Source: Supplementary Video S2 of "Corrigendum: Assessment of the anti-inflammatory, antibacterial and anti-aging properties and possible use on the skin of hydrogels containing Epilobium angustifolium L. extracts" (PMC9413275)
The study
The authors prepare hydrogels containing dry ethanol, isopropanol or water extracts of the plant Epilobium angustifolium and test their possible use on skin; wound healing is among the listed topics.

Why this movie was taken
It is one of four videos, a control (CTRL) and one for each hydrogel. By file number this is HEa-iPrOH, the hydrogel with the isopropanol extract; no label in the frames confirms it. It appears to be a wound-healing (gap) assay: a cell layer with a cell-free strip at the start. The available text does not name the cells, dose or method; the elongated shape suggests skin fibroblasts, but this is unsure. Single panel, greyscale transmitted light, no fluorescent marker apparent. The printed clock runs from 2022.02.16 16:41:18 to 2022.02.17 04:41:16, about 12 h; about 62 distinct images suggest roughly 12 min between them. Scale bar 500 µm.

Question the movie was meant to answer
How do the cells beside the gap, and the gap itself, behave over time with this hydrogel treatment?

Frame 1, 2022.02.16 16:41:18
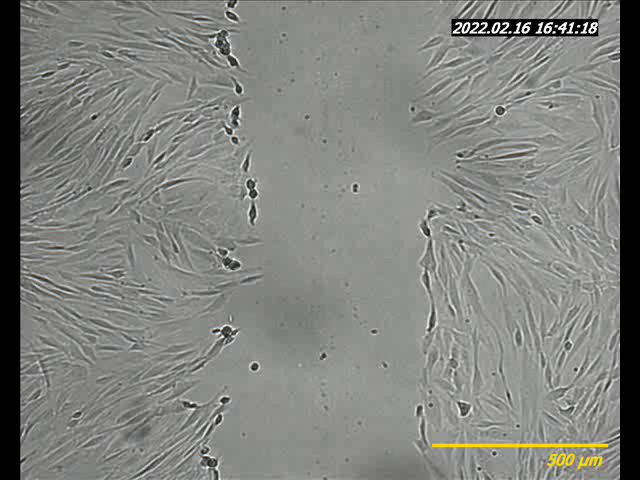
The system is a sheet of adherent, spindle-shaped cells, probably skin fibroblasts, bordering a strip of bare substrate. Fibroblasts normally pull themselves along by pushing out actin-driven protrusions at the front, gripping the surface through integrin adhesions, and contracting and releasing the rear. In a crowded layer, neighbours limit this movement and line cells up into parallel streams. A free edge removes that restraint on one side, so cells there usually polarise toward the open space and crawl in, often singly rather than as a tight epithelial-like front. The experiment asks how this response proceeds under the hydrogel, probably the isopropanol-extract one. Over about 12 h, migration should contribute more than proliferation.

At this moment the response has barely begun. The gap is roughly 500–550 µm wide and holds only a few rounded cells or fragments. Behind both margins the cells are well spread and aligned in local streams, some pointing at the gap and others, along the lower right margin, running parallel to it. Many cells on the left margin are compact, dark and rounded, strung along a nearly straight line; they were probably confined by an insert wall or damaged by a scratch. A few slender cells already reach slightly past this line.

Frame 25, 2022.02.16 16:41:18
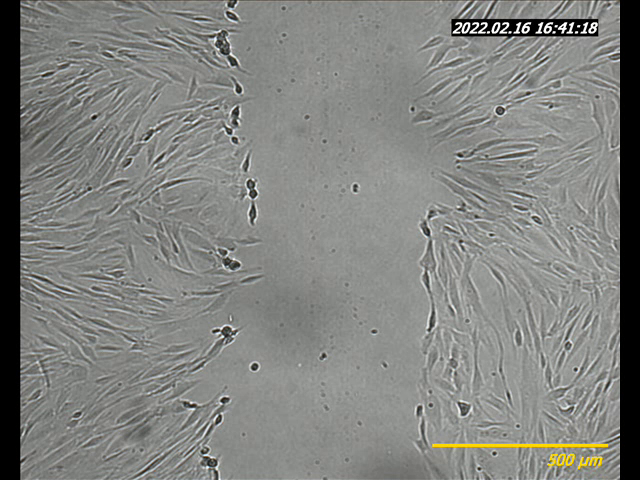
The cell layer has not visibly changed because no experimental time has passed: the printed clock still reads 16:41:18, and every spindle cell, rounded margin cell and loose body in the gap keeps its place and shape. This is the starting image held on screen, so the stillness says nothing about whether the cells are slow to polarise or whether the hydrogel holds them back.

It does serve as the baseline for later movement. The two margins start differently: along the upper right, tapered cells already point into the open strip, whereas the lower right edge is lined by thin cells lying along it, with dark, compact ones among them, much like the left border. Cells already aimed at the gap could probably advance directly, while those lying along the edge would first have to turn or extend a new protrusion sideways.

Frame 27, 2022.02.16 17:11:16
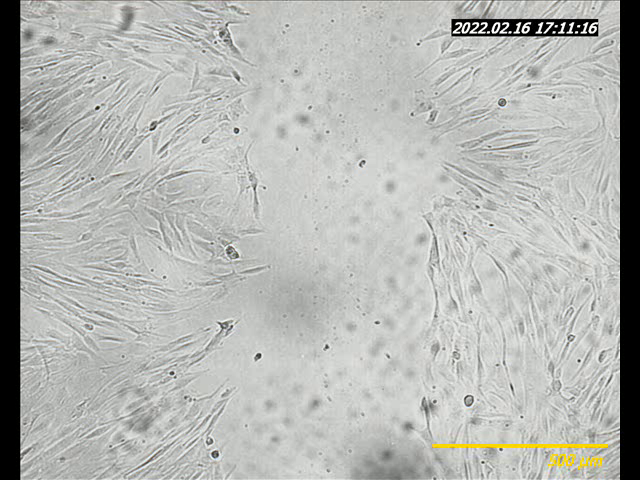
The margin cells are recovering from their compact state and gripping the substrate again, an early step before net migration. Over these 30 minutes, much of the beaded line of dark, rounded cells on the left border has been replaced by flat cells with thin, ragged edges and tapered processes, and the dark cells along the lower right edge have drawn out into smoother spindles. Such respreading probably reflects actin-driven protrusion and new integrin adhesions. It suggests that many of these cells were rounded but alive, although some may have detached, and a few stay round, including a granular one mid-margin. One cell goes the other way: in the lower right layer, a dark angular cell has become round, either losing its grip or preparing to divide.

The gap has hardly narrowed: once a shift of the whole field is allowed for, leading tips have gained roughly 10 µm at most. Cells behind the edge keep their streams. Blurred, out-of-focus bodies have appeared, perhaps hydrogel particles or loosened cells; they are not cells colonising the gap.

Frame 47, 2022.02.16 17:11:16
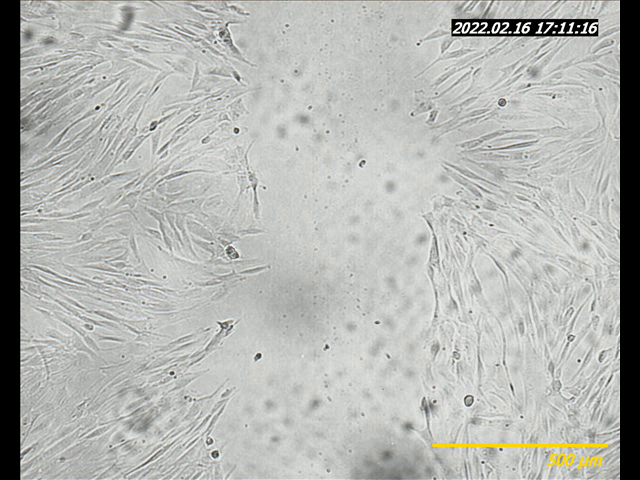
The cells have not visibly changed because no experimental time has passed: the clock still reads 17:11:16, and every spindle, ragged edge and rounded cell keeps its shape and place. This stillness cannot tell us whether migration has paused or whether the hydrogel slows it.

The held moment does show that respreading and polarising toward the gap are separate steps. Halfway along the left margin, one reattached cell lies along the border with fine processes on several sides, so it has regained grip but probably not settled on a front. Just below it, a slender cell already points its tapered tip into the bare strip, and fans of spindles on the upper right do the same. If alignment sets the early pace, these cells should advance first, while those lying along the lower right edge should lag; later frames can test this.

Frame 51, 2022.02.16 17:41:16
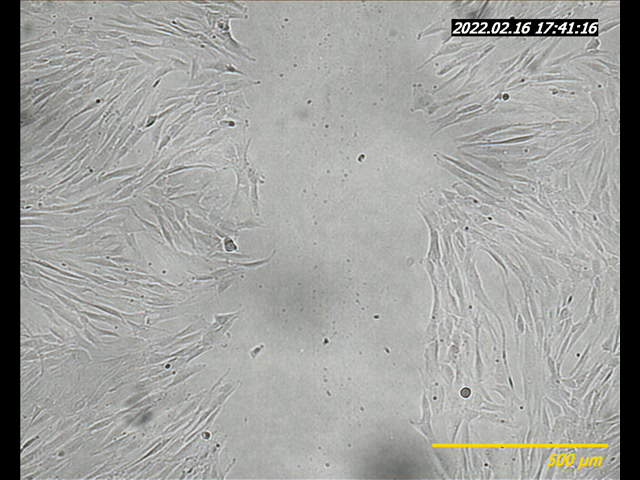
The margin cells are moving from respreading into early polarised migration, but they advance singly and unevenly. After allowing for a shift of the field, the leading spindle midway down the left border has pushed its tip 20–25 µm further across and bent it along the gap. Opposite, the foremost fan cell has sharpened its tip but stands no farther out than at the start, so already pointing at the gap does not guarantee an early advance. The tips may only be extending, since the cell bodies have hardly followed.

Along the lower right edge, cells still lie mostly parallel to the border, but they have flattened and one pushes a small spike sideways into the gap, probably testing for a new front. A dark cell on the lower left margin has begun to spread, and a once spherical body lying in the gap near it has become oblong. The granular margin cell remains rounded, so recovery is incomplete. The round cell within the lower right layer is still round and could be dividing or loosely attached. Most blurred bodies have gone, consistent with drifting, unattached material.

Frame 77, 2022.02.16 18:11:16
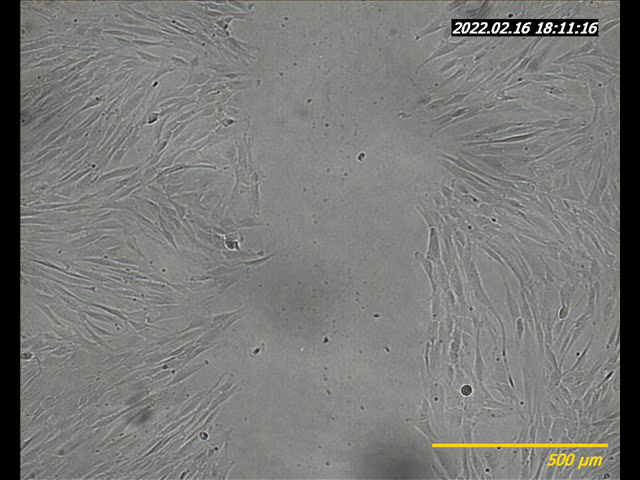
The margin cells are still exploring the gap through protrusions, and initial alignment remains a weak predictor of who leads. On the upper right, a ragged, thinly spread cell has probably pushed its front roughly 40 µm into the open strip, marked by a small refractile tip, while the tapered fan cells just below show no clear gain, though lower contrast may hide thin tips. On the lower right edge, the earlier sideways spike has grown by about 15 µm into a blunt process, and the spindle below it bends its upper end outward. This cell is probably building adhesions on a new side before turning its body.

The left leading spindle gains another 20–25 µm and its tip has split into two fine prongs, while its neighbour above has hardly moved. The lower-left cell that spread out has drawn into a spindle pointing at the gap. Most cell bodies stay back, so extension still outpaces translocation. The round lower-right cell has not divided, and another cell deeper in that layer has become compact and refractile, perhaps loosening or preparing for mitosis.

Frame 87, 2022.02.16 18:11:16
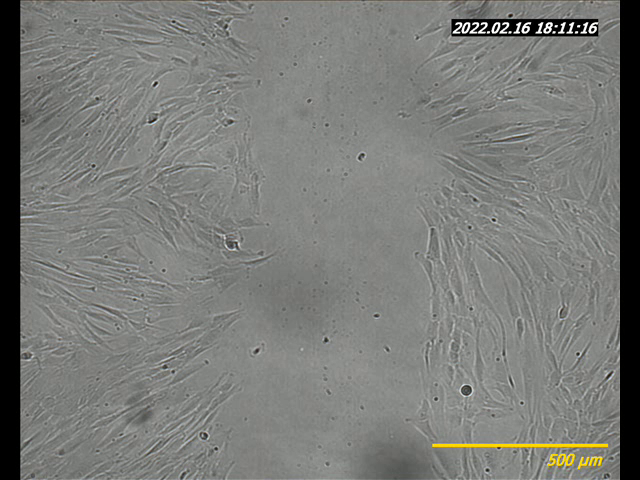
The cells have not visibly changed because no experimental time has passed: the clock still reads 18:11:16, and every leading tip, rounded cell and loose body keeps its place. This stillness is not evidence of a pause in migration or of an effect of the hydrogel.

At 1.5 h, the held view shows that closure rests on a few pioneer cells, not on a front moving as one. The gap is about 375 µm wide between the left leading spindle and the blunt process opposite, but still roughly 500 µm or more where no such cells reach out. No spread cell has yet separated from either margin. Most small bodies in the gap remain unspread, but one near the lower left margin is oblong with a small projection, so it may be a live cell starting to grip. The leaders probably still rest their rear ends among their neighbours, so translocation would show next as bodies and tails leaving the layer behind the tips.

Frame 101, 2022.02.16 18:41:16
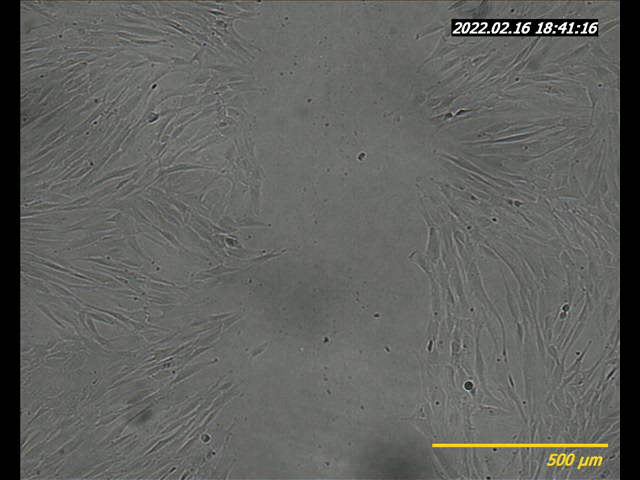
The layer is now probably producing new cells while its leaders keep migrating. Deep in the lower right layer, the cell that had turned compact has become two touching round bodies, favouring mitosis over loosening, though fragmentation of a dying cell could look similar until both respread. The larger round cell nearby is still undivided after at least 90 minutes and has shifted by about 20 µm, so loose attachment is more likely there. Other cells have become compact, on the upper right and lower right margins; they may be entering mitosis or contracting.

The left leader gains about 20–25 µm, much as in each of the previous two intervals, and its body now seems to edge forward too. Opposite, the blunt process gains about as much and its cell now slants outward, suggesting the new side is becoming the front. They stand about 320–350 µm apart.

The granular margin cell is less refractile, and one dark body in the gap near the lower left margin now looks pale and elongated; both may be spreading, although contrast has dropped overall.

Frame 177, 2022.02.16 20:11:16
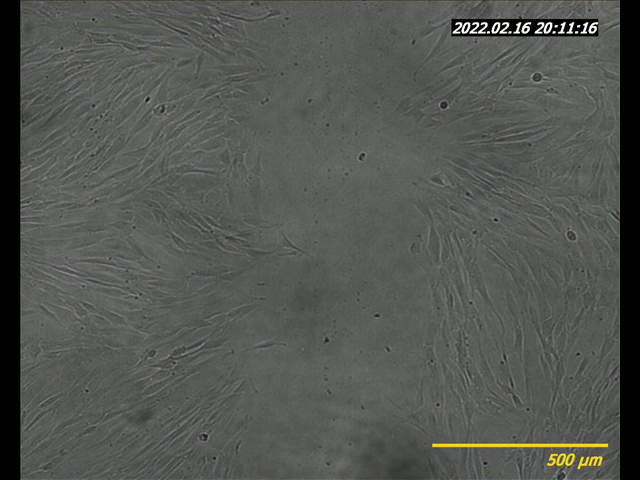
The left margin has shifted from tip extension to real cell translocation. Its leader advances about 60 µm over 90 minutes, and its body now sits in the gap: it was triangular at 19:41, with one arm across the gap and one along it, and has straightened into a slanted spindle. A second cell follows, its tip touching the leader's flank. Below, the pale body has become a slender spindle over 100 µm long: a live cell, now spread and migrating on bare substrate.

The right side lags. Its blunt process has become a small paddle and gained no ground, so this side had not settled as the front. The leaders stand roughly 290 µm apart.

Division probably continues, both within the layer and at its edge. In the lower left layer, a cell rounded up, became two bodies and respread as spindles within about 90 minutes. On the left margin itself, another pair of dark bodies appeared at 19:11, separated and has mostly flattened. The earlier lower right pair has also flattened, supporting mitosis over death. The large round cell there has vanished, fitting loose attachment, though respreading is possible. Another cell has rounded on the upper right. The granular margin cell has finally flattened.

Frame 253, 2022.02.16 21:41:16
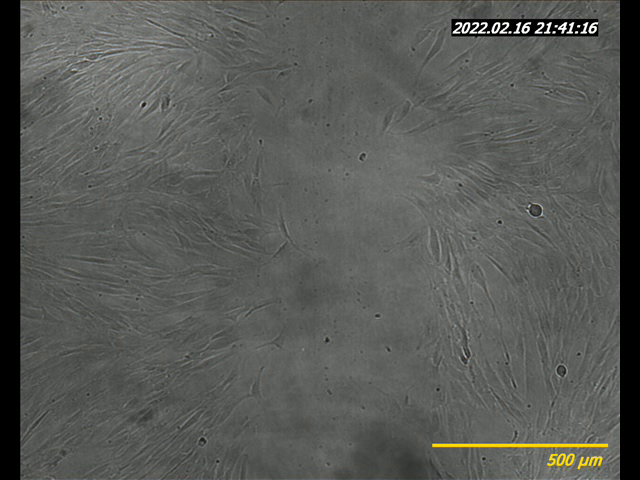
The right margin is now catching up while the left leaders slow and turn. The stalled paddle has been replaced by a thin, branched process reaching roughly 70–80 µm further into the gap, so the lag on this side was temporary. On the upper right, two broad spindles now lead their stream, perhaps 50 µm ahead of its former edge.

Opposite, the left leader's foremost tip gains only 10–15 µm. Its body has swung to point along the gap, with the second cell just behind it. The spindle below has widened its front without advancing. These halts fit fibroblasts repeatedly choosing new fronts. The nearest tips stand about 200 µm apart, although the right one is faint.

Division looks frequent. On both upper and lower left, a doublet appears and respreads within about an hour, and a plump cell right of the gap rounds up within 30 minutes, probably entering mitosis. The right edge joins in: one of its cells was round at 20:41 and drawn out again by 21:11, a doublet just inside the edge had gone by 21:41, and another compact pair has since formed nearby. Division therefore probably adds cells at the margin as well as behind it, while migration does the crossing.

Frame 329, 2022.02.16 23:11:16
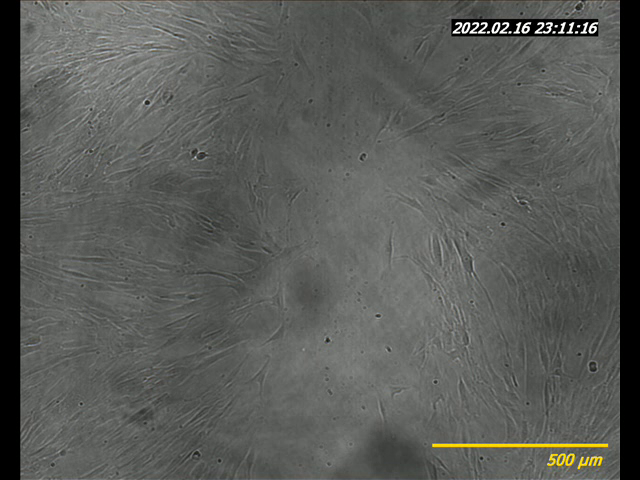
The pioneers are now steering along the gap as well as across it, so individual cells move while the narrowest crossing stalls at roughly 200 µm. On the left, the upright cell has slid perhaps 70 µm along the strip, while the neighbour that followed it points straight across. Opposite, the branched process has resolved into a slender cell lying along the gap, its body about 60 µm farther out but its foremost tip no farther. A thin line still links it to the margin, probably a slowly releasing rear adhesion.

In the lower gap, a spindle and a triangular cell now sit on bare substrate about 100–150 µm beyond the right edge, while the lower-left cells reshape with little advance.

Of the two round cells right of the gap, the lower became a doublet within 30 minutes and then flattened, supporting mitosis. The upper stayed round for at least 30 minutes and then broke into small, ragged bodies, which could be daughters respreading or a blebbing, dying cell. More doublets appear in the left layer, so division probably continues under this treatment.

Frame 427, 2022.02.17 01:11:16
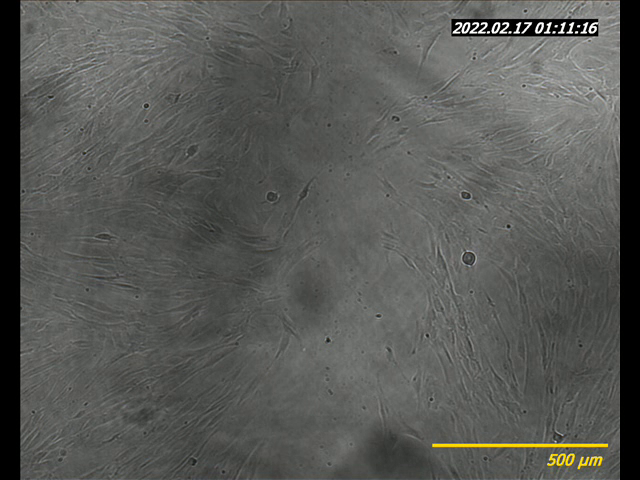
Cells at the very front now appear to be dividing, so proliferation and migration compete in the same cells. On the right, the slender pioneer rounded up inside the gap by 00:41, then gave way within 30 minutes to several short, parallel spindles at the same spot. This looks like mitosis followed by daughters respreading, though the split itself was not caught. In other cells, mitotic entry dismantles integrin adhesions so that the cell can round (PMC9106588), which helps explain why that side gained little ground. On the left front, a tethered doublet and two round cells appeared at 00:11 and had respread by 00:41.

The left upright cell has stretched to about 200 µm, its body moving perhaps 30 µm while its tail stays anchored, and a cell beside it has just rounded. In the upper gap, a small particle that had lain still was caught by the tip of the upper-right stream and carried back roughly 140 µm, probably by rearward flow on the cells, so that front is exerting traction.

The narrowest crossing is still about 170–180 µm, and the lower gap remains much wider. Behind the right margin, a large, previously spread cell has stayed round for at least 30 minutes, probably in mitosis.

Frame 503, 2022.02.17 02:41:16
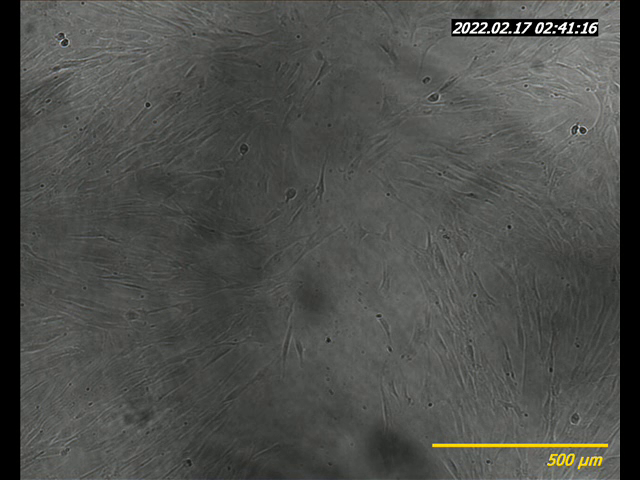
Migration has regained the upper hand, and the two fronts are now close to meeting. From the left margin, a bundle of long spindles has pushed its tips about 60 µm across the strip. Opposite, small branched cells, probably the dividing pioneer's progeny, now spread toward them, cutting the narrowest crossing from 170–180 µm to roughly 50 µm. The upright cell has also moved about 50 µm, bringing it near the upper-right stream. It was briefly compact at 01:41 and a spindle again by 02:11, with thin spindles behind it, so it contracted and freed its tail or perhaps divided.

In the upper gap, a doublet stood about 150 µm out from the right margin at 01:41 and had respread by 02:11, probably another pioneer dividing, and spindles from the left are about 200 µm beyond their starting line. Lower down, slender spindles from the left slip another 60–80 µm, almost wholly along the strip, and a few from the right lie in the gap, so roughly 230–250 µm stays sparsely filled.

Doublets at upper left and upper right suggest that division continues behind the edge too. The large round cell behind the right margin became ragged and beaded within 30 minutes, then dwindled to granular remnants; blebbing death seems at least as likely as mitosis, though daughters could have spread out of view.

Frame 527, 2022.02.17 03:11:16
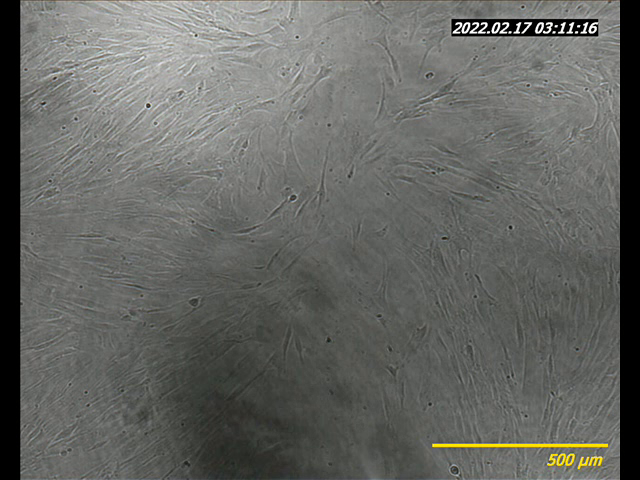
The layer is mainly finishing rounds of division and respreading, while the gap gains little. The upper-left and upper-right doublets have disappeared within 30 minutes, consistent with daughters flattening into the streams. A single round cell near the left front has flattened too, and the dark cell at the upper-right front is drawn into a spindle. New round cells left of the gap and at the lower right edge suggest that others are rounding up. A larger round cell beside the upright cell is now small and refractile, with a paler body against it; this could be late division or shrinking death.

The upright cell's body has barely moved, but its upper arm looks longer. At the narrowest crossing, the left tips and branched cells opposite still show no clear contact; the faint tips stand perhaps 70 µm apart and may even have pulled back. Two long spindles now show in the upper gap, perhaps the daughters of the pair that rounded there earlier. Lower down, a triangular cell now sits in the gap about 110 µm out from the right border, with about 250 µm still open on its other side. Brighter illumination above makes some spindles clearer, so not all are new arrivals.

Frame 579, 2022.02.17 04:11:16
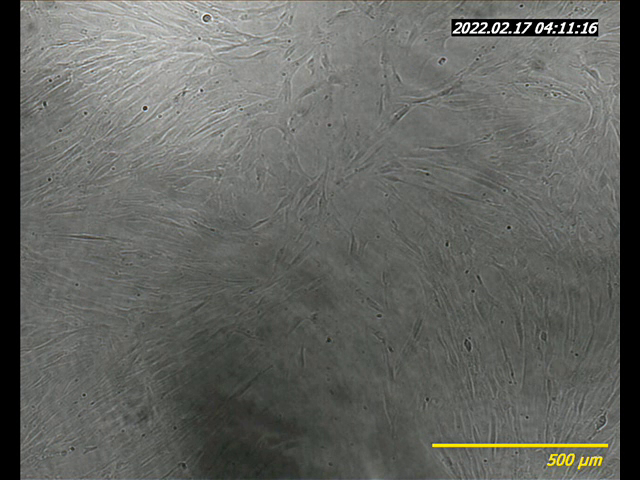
The two sides are now close to forming a first cellular bridge, in the upper gap. The cluster around the upright cell has spread into several overlapping spindles that reach toward the upper-right stream, whose leading cells form an almost continuous line down to them. The remaining space is perhaps 20-40 µm or less, and fine tips may already touch, though contrast is too low to confirm contact. The compact body and its paler companion beside the upright cell gave way to spindles within 30 minutes, so late division now seems likelier than death.

The upper-right leaders contracted into dark, beaded bodies at 03:41 and were long spindles again by 04:11. Division with respreading could explain this, or brief contraction, since they kept their attachments. The round cell left of the gap has also flattened, while new compact cells appear in the right layer.

Lower down, the triangular cell is no longer recognisable, probably having elongated, and scattered spindles still leave a gap roughly 200-250 µm wide.

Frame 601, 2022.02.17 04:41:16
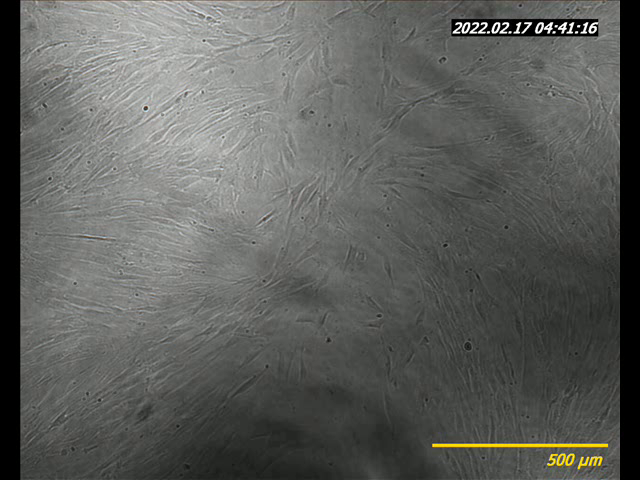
The upper bridge is consolidating while the lower gap remains sparsely filled. The upper-right leaders have flattened into long, smooth spindles running almost to the cluster near the left front, probably with renewed adhesion after their contraction. At most a few tens of micrometres seem to separate them, but direct contact is still unproven. A long, thin cell or process now links that cluster to the left stream below, so the pioneers are joining into a loose network.

Rounding continues too. A tapered cell in the lower right layer is now round, probably entering mitosis, while other compact cells nearby are no longer visible. At the left front, a curved cell has shortened to about half its length and become refractile; it may have released one end or begun to round.

After 12 h, the gap has closed unevenly: one file of cells nearly bridges its upper middle, but about 250 µm or more stays sparsely filled below, with scattered cells. Migration and, probably, division clearly persisted; whether the hydrogel changed their pace cannot be read from this treated field alone.

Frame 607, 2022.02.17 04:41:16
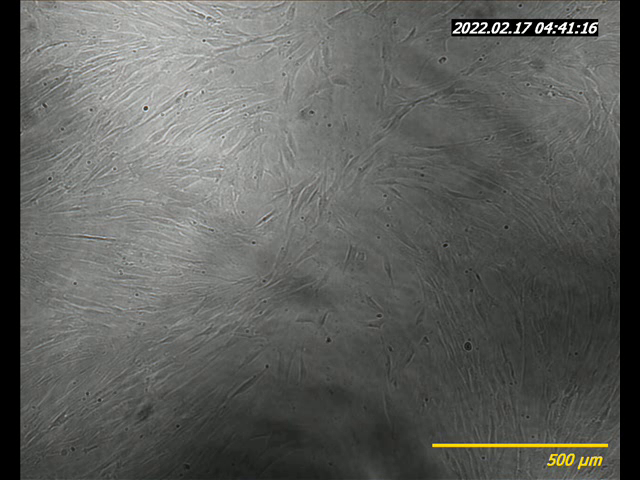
The cells have not visibly changed because no experimental time has passed: the clock still reads 04:41:16, and the round cell in the lower right layer, the refractile cell at the left front and the bridging spindles all stay put. The stillness does not mean that migration has ended.

The held view refines where closure stands. The near-bridge is a local, diagonal file of spindles lined up end to end between the upper-right stream and the left cluster. Above it remains a sparsely filled pocket roughly 110–200 µm wide, where the strip began at about 500 µm, so cells have moved in there from both sides without yet meeting. The cells are probably orienting along their neighbours, as fibroblasts do in other cultures, so one stream extends across while adjacent substrate stays bare. Full closure would need cells to fill in sideways from this bridge and from both margins, which the movie ends too early to show.

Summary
The cells, probably fibroblasts, grip the substrate, extend protrusions and pull their bodies into free space, while neighbours guide their direction. At 16:41 the bare strip was about 500–550 µm wide and many margin cells were compact and rounded. By 17:11 most had respread, and by 17:41 a few tips were entering the gap, not always those already pointing at it. Extension came first, about 20–25 µm per 30 minutes in the left leader; by 20:11 whole cells sat on bare substrate, including a pale body that had become a spindle. Pioneers then advanced, stalled and turned along the gap, so the narrowest crossing was still about 170–180 µm at 01:11. Round cells became doublets and respread behind the edge, on both margins (from 19:11 on the left, 20:41 on the right) and among the pioneers, consistent with continuing division. A few round cells instead went ragged and may have died. After 01:11 the left spindles and right-hand branched cells approached each other, to about 50 µm at 02:41, but did not clearly join. By 04:41 a separate diagonal file of spindles nearly or actually bridged the upper-middle gap. Above it a pocket of about 110–200 µm remained, and below, scattered cells occupied a wider space, probably 250–400 µm across, with shading hiding the edges near the bottom.

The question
Partly answered. Beside the gap, cells recovered, polarised and migrated as individuals and loose streams, and some probably divided; the gap filled unevenly and did not close within 12 h. The frames at 16:41 and 17:41 show recovery, 20:11 shows the first clear translocation, and 02:41 and 04:41 show the near-bridge and the sparse lower region. Falling contrast makes late contacts and widths uncertain. The paper's three other movies show similar behaviour: compact cells along the margin at the start, later doublets and uneven filling over about 12 h. They are one field each, filmed on different days, and no label in the frames says which is the control, so they cannot show whether this hydrogel sped, slowed or left closure unchanged. That needs labelled replicates measured identically. The treatment here is also inferred from the file number. The movie shows only that migration, and probably division, remain possible under this condition.

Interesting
First, cells at the front rounded and were replaced by spindles (about 00:11–01:11, and again in the upper gap at 01:41–02:11). Division there could halt a pioneer, then supply two migrants. I am moderately sure, as the split itself was rarely caught, and cells that merely lose adhesion can round in a similar way (PMC10165398). A live chromatin marker would confirm mitosis; comparing closure with and without a division inhibitor would measure its contribution.

Second, the near-bridge formed as a diagonal file continuing the upper-right stream, while adjacent substrate stayed sparse. Stream alignment may therefore direct closure. My confidence is low to moderate, since initial alignment predicted early leaders poorly. Tracking cells across many gaps, or presetting alignment on grooved substrates, would test it.

Third, most compact margin cells respread within 30–60 minutes, suggesting reversible confinement or stress rather than death. Compact margin cells at the start of all four movies point to the way the gap was made rather than to this hydrogel, though recovery looked slower in at least one of the others. I am fairly sure many cells survived, but not of the cause. Viability dyes and single-cell tracking, comparing insert-made with scratched gaps and treated with control cells, would separate these explanations.

